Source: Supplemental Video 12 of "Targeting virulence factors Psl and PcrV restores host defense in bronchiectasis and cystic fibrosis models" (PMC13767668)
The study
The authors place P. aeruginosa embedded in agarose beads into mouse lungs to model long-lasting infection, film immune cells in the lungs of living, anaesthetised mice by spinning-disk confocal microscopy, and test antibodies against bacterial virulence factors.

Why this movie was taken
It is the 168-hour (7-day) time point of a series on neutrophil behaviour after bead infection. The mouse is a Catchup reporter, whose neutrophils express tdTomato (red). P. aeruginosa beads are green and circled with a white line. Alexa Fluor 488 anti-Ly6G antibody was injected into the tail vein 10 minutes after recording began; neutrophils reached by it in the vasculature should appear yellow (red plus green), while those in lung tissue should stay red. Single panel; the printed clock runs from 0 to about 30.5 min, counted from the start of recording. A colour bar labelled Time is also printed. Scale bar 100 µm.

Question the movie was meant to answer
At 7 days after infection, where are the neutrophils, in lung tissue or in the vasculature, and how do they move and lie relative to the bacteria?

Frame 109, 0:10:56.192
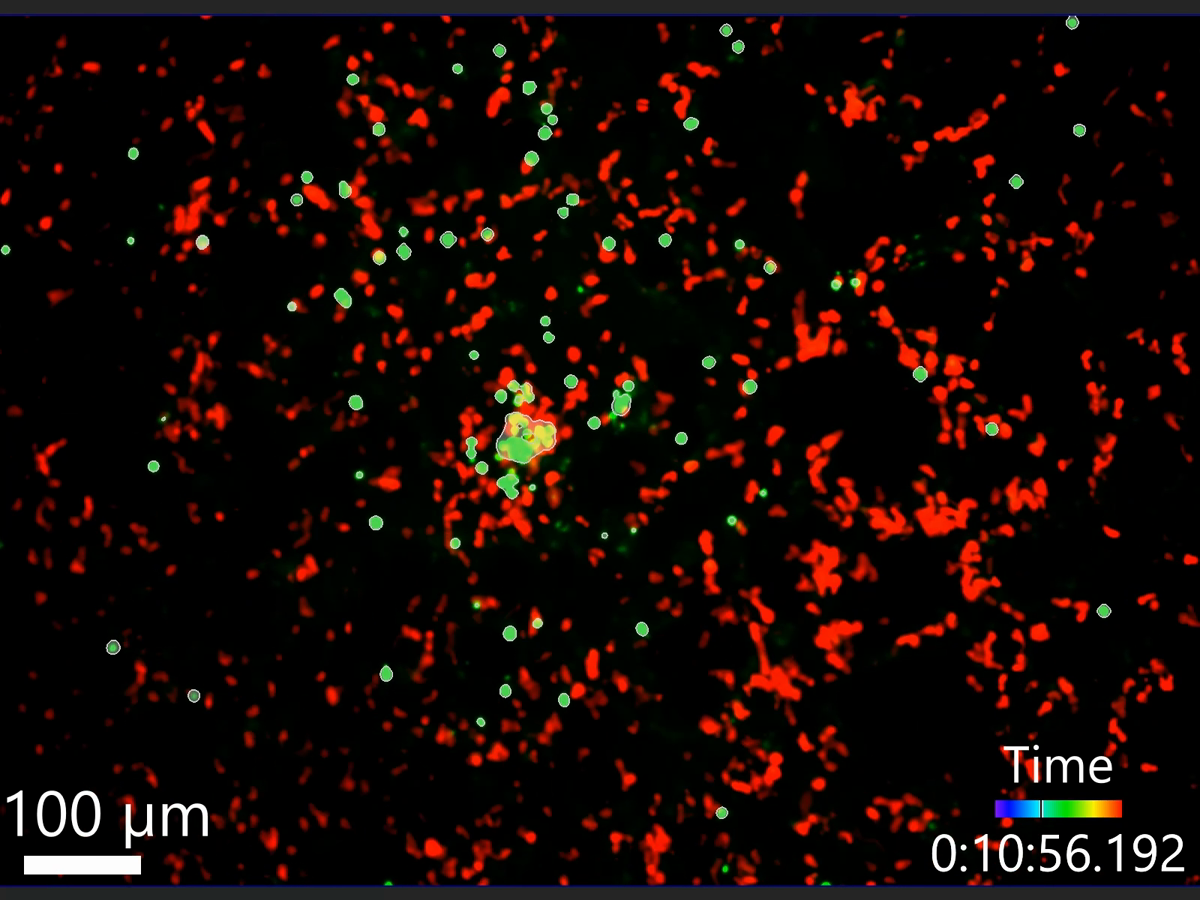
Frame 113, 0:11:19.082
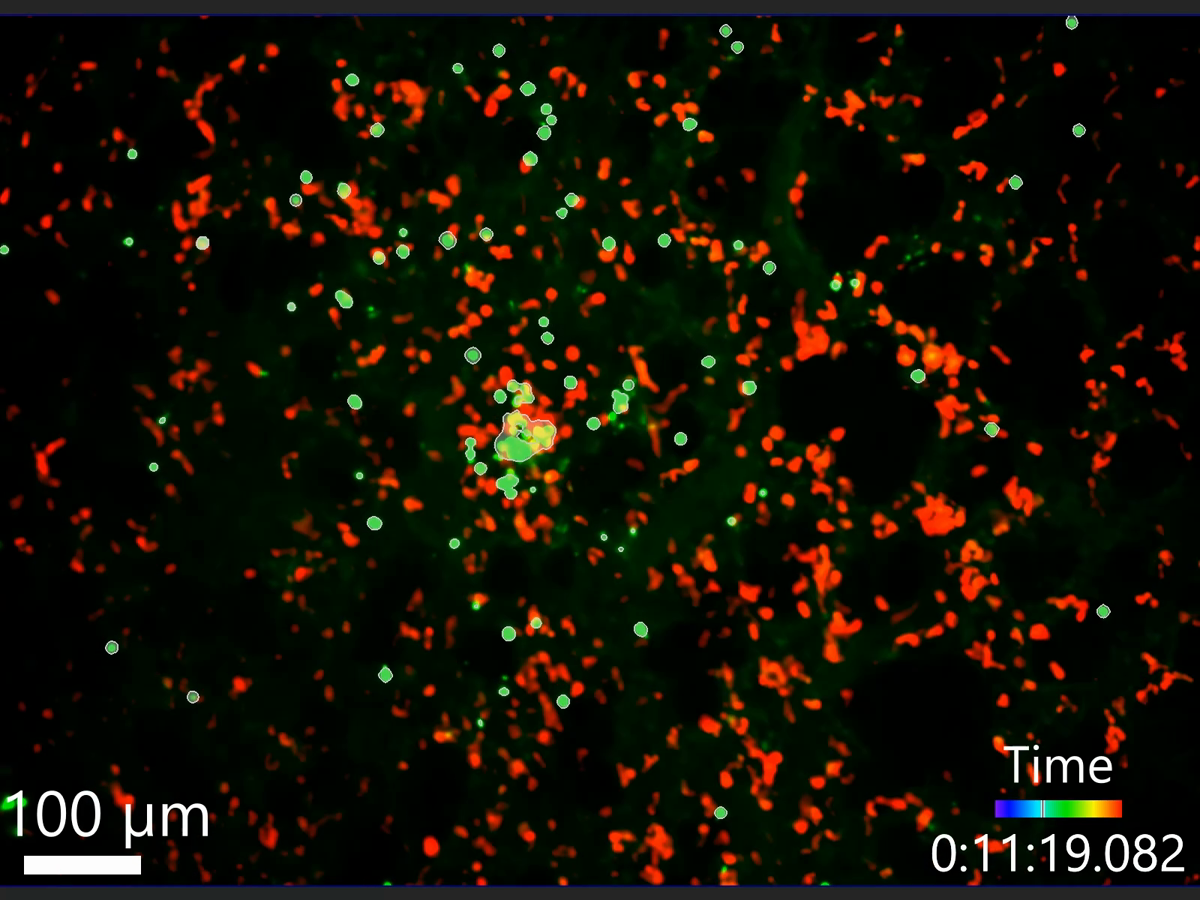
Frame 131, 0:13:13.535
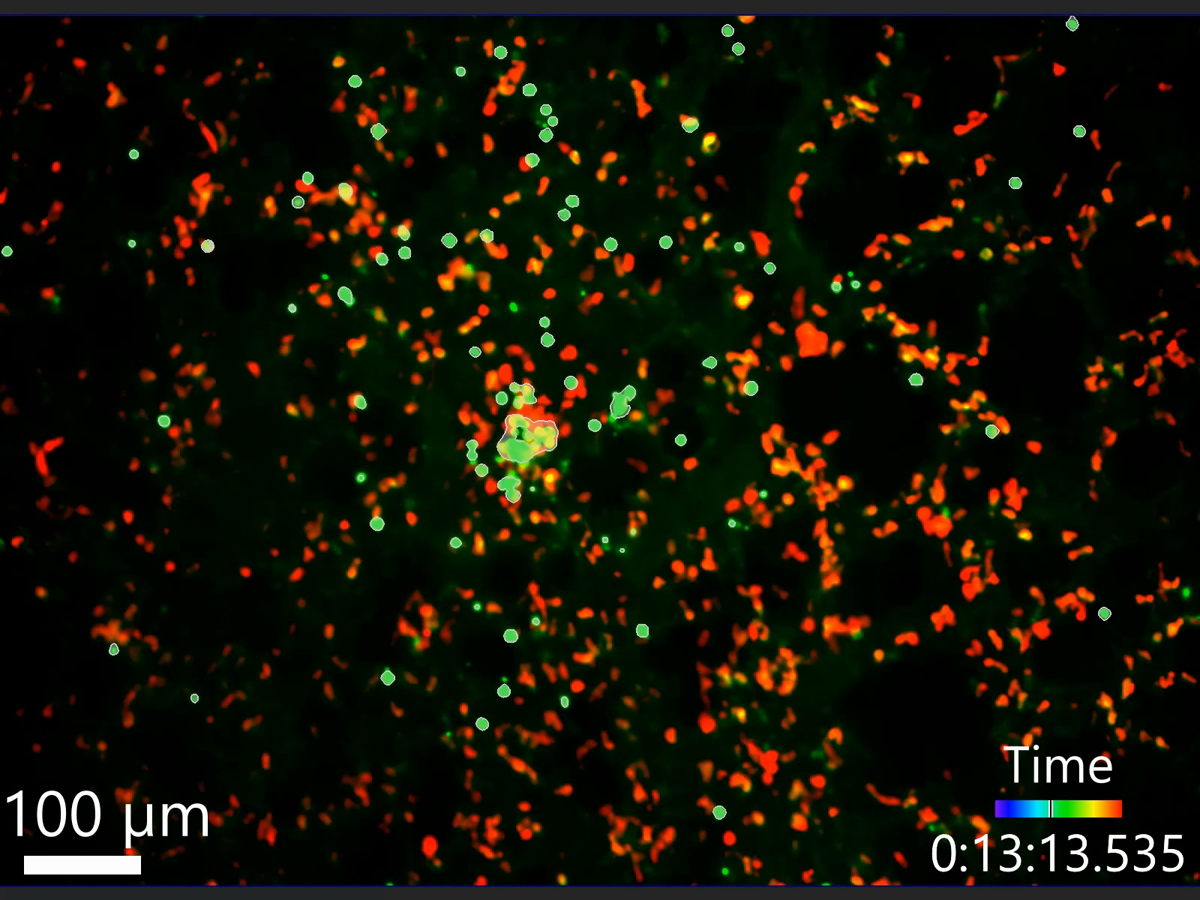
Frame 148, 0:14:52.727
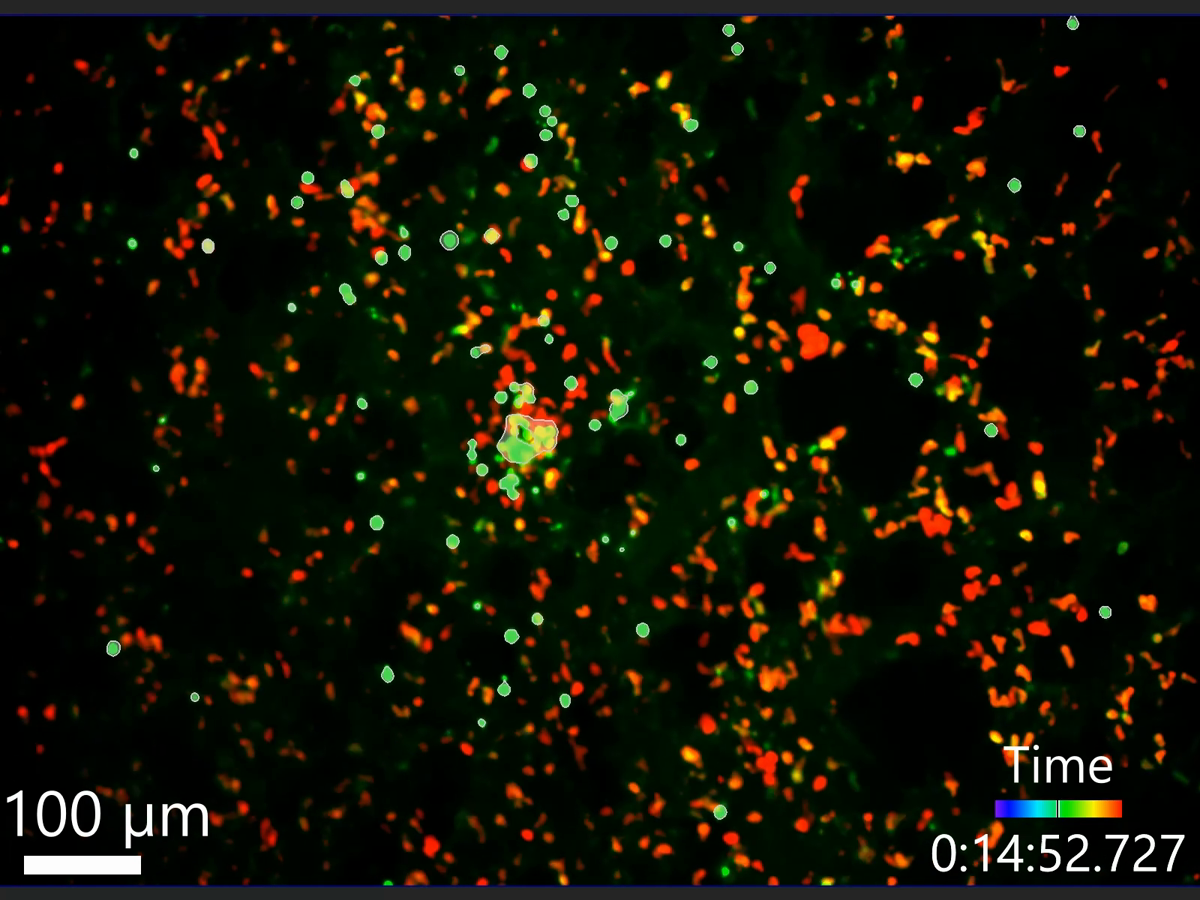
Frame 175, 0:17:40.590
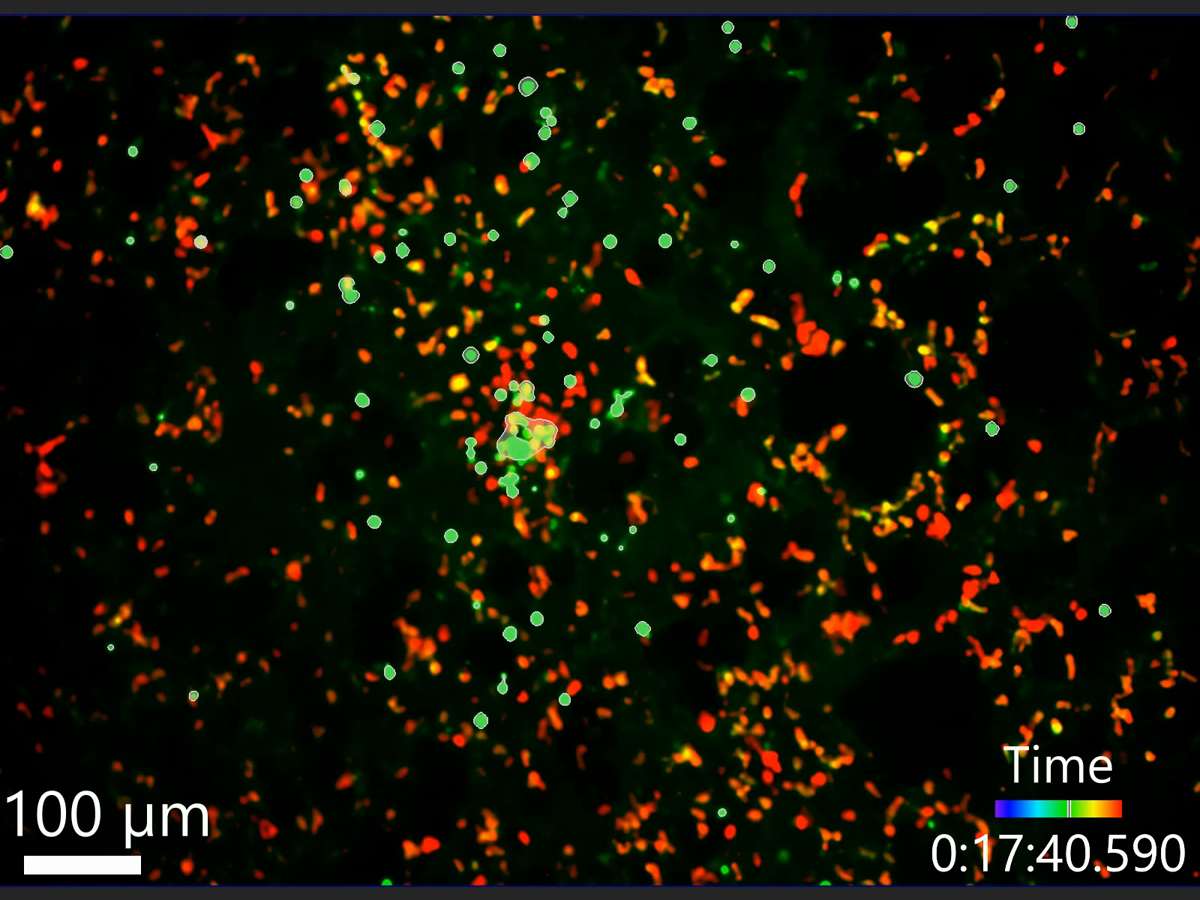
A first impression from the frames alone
Blood-accessible neutrophils drop abruptly as antibody arrives and then keep declining, while the unlabelled collar holds. Seen: tdTomato area rose about 15% by 10:56, fell about 9% in the image where the Alexa 488 haze appeared, then kept falling. Away from the cluster, labelled area fell about 40% from its 15-16 min level by the end, against about 12% for unlabelled area, and the unlabelled collar kept its area. Reversal of a rising trend at antibody arrival, confined mainly to one compartment, argues against bleaching or focus alone. Inference: the bolus may have flushed loosely held cells, or anti-Ly6G may change adhesion or deformability within minutes. Anaesthesia, blood pressure or imaging could also cause it. If antibody or bolus is responsible, the label disturbs the vascular pool it is meant to report.

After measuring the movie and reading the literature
Lung vessel neutrophils thin after labelling antibody arrives
In one recording of one infected mouse lung, neutrophils had been building up until a labelling antibody was injected; over the next 20 minutes the cells the antibody had reached fell by about a third while unlabelled ones changed little, but no control injection shows whether the antibody was the cause.

Nothing here tests the cause: there is one injected movie, one mouse and no control injection. What can be tested is whether the decline is real, and it is.

At day 7 this field is crowded with neutrophils. Red area away from the main bacterial cluster rises about 10% in the first 11 min, steps down about 10% in the frame where green haze appears, then falls steadily to 43% below its earlier level. Cells counted fall less, from 633 to 465 per frame (-27%). Area overstates the loss: random deletion of cells explains about 60% of it, and the rest is smaller or fainter labelled cells. The step is the largest in the movie but is mostly clump area, with little change in object number, so the slow decline is the firm result.

The loss is selective. Labelled cells go from 386 to 247 per frame, unlabelled from 164 to 146. How flat the unlabelled curve looks depends on the colour cut, and the fall is smaller on the left of the field. Unlabelled cells stay in place longer, as tissue cells should. In the collar round the cluster unlabelled cells hold, but labelled ones fall. The green channel falls too. Beads, drift and static unlabelled cells are stable, so focus, inflation and bleaching are poor explanations.

Video S2 proves to be the same field. Over its two hours, with no anti-Ly6G injection described, neutrophil area roughly doubles, with a plateau and slight dip at the end; no 20-min stretch drops more than 7.4%. The reversal in S12 departs from that history, though the gap between the movies is unknown and S2's minute-to-minute noise is too large to judge the step.

The best reading is that the injection set off a net loss of blood-accessible neutrophils, with antibody (about 50%) ahead of bolus alone (15%) because the fall lasts 20 min. Anti-Ly6G frees neutrophils stalled in brain capillaries within minutes, but one review puts the fall in circulating cells at hours. Failing circulation after long anaesthesia (22%) is not excluded. Where the cells went is unknown.

The source passages and legends read do not mention the decline; figure images could not be opened. The authors' claim that most neutrophils are vascular is not overturned, since losing labelled cells would only shrink that share. The practical caution is to count soon after labelling and add an uninjected control. I rate this a new case of a known kind.

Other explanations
1. Failing circulation, anaesthesia or general decline coinciding with injection, about 22%. For: over 2 h of imaging, build-up flat at end of S2. Against: reversal in the haze frame; labelled-cell mobility little changed (overlap after 8 frames 0.41 to 0.38). Not excluded.
2. Bolus or carrier flush alone, about 15%. For: step at arrival, mainly clump area. Against: loss continues for 20 min. Not excluded.
3. Bleaching, quenching or display change, about 7%. For: labelled integrated red -20%, static labelled pixels 175 to 169. Against: static unlabelled cells do not fade, decline is threshold-independent, green falls in parallel, counts fall.
4. Focus or depth change, about 2%. Tracked bead peaks and sizes steady.
5. Labelled cells turning unlabelled, or moving into tissue, about 4%. The first would raise unlabelled area: it does slightly at ratio 0.15-0.2, not at 0.25 or 0.35. The second would leave total red unchanged, and total red falls.
6. Clump dispersal as a separate process (compatible with any of the above). Clump area 34.8k to 9.6k px. Random thinning matched on area gives 13.0k (SD 2.0k), matched on cell number 20.3k (SD 2.8k), so thinning alone does not account for all of it once cell number is matched.

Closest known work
Nearest opened: PMC11710767 (abstract): states anti-Ly6G reduces neutrophil capillary stalls in minutes in Alzheimer mouse brain. Same: antibody, capillary neutrophils, time scale. Differs: organ, 4 mg/kg treatment dose, no counting of labelled against unlabelled cells. PMC8754422 (opened, a check, review): almost immediate fall in stalls, circulating neutrophils down within several hours. PMC7303150 (opened): brain stalls released by anti-Ly6G. PMC7265525 (opened passages): depletion and turnover in blood and lung over days; anti-Ly6G alone did not lower neutrophil prevalence there. PMC8089477 (not opened): lung marginated neutrophils after E. coli. Left as new: a minute-scale, selective fall of labelled neutrophils in an infected lung during a labelling injection, in one mouse.

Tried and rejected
Step as a loss of whole cells: mostly rejected, small-object number does not step. Focus, drift, inflation and bleaching as main causes: rejected. Apparent bead dimming in a fixed mask (170 to 120): mask drift; tracked peaks flat. First collar region was miscentred and redone. First reader's 'collar keeps its area' holds only for unlabelled cells. S2 one-minute steps are too noisy (SD 7.6%, 20 drops over 10%) to judge the 10% step. Clump dispersal: not separable from thinning and shrinkage. Title-and-abstract searches for this effect in lung found none, which is weak evidence of absence.

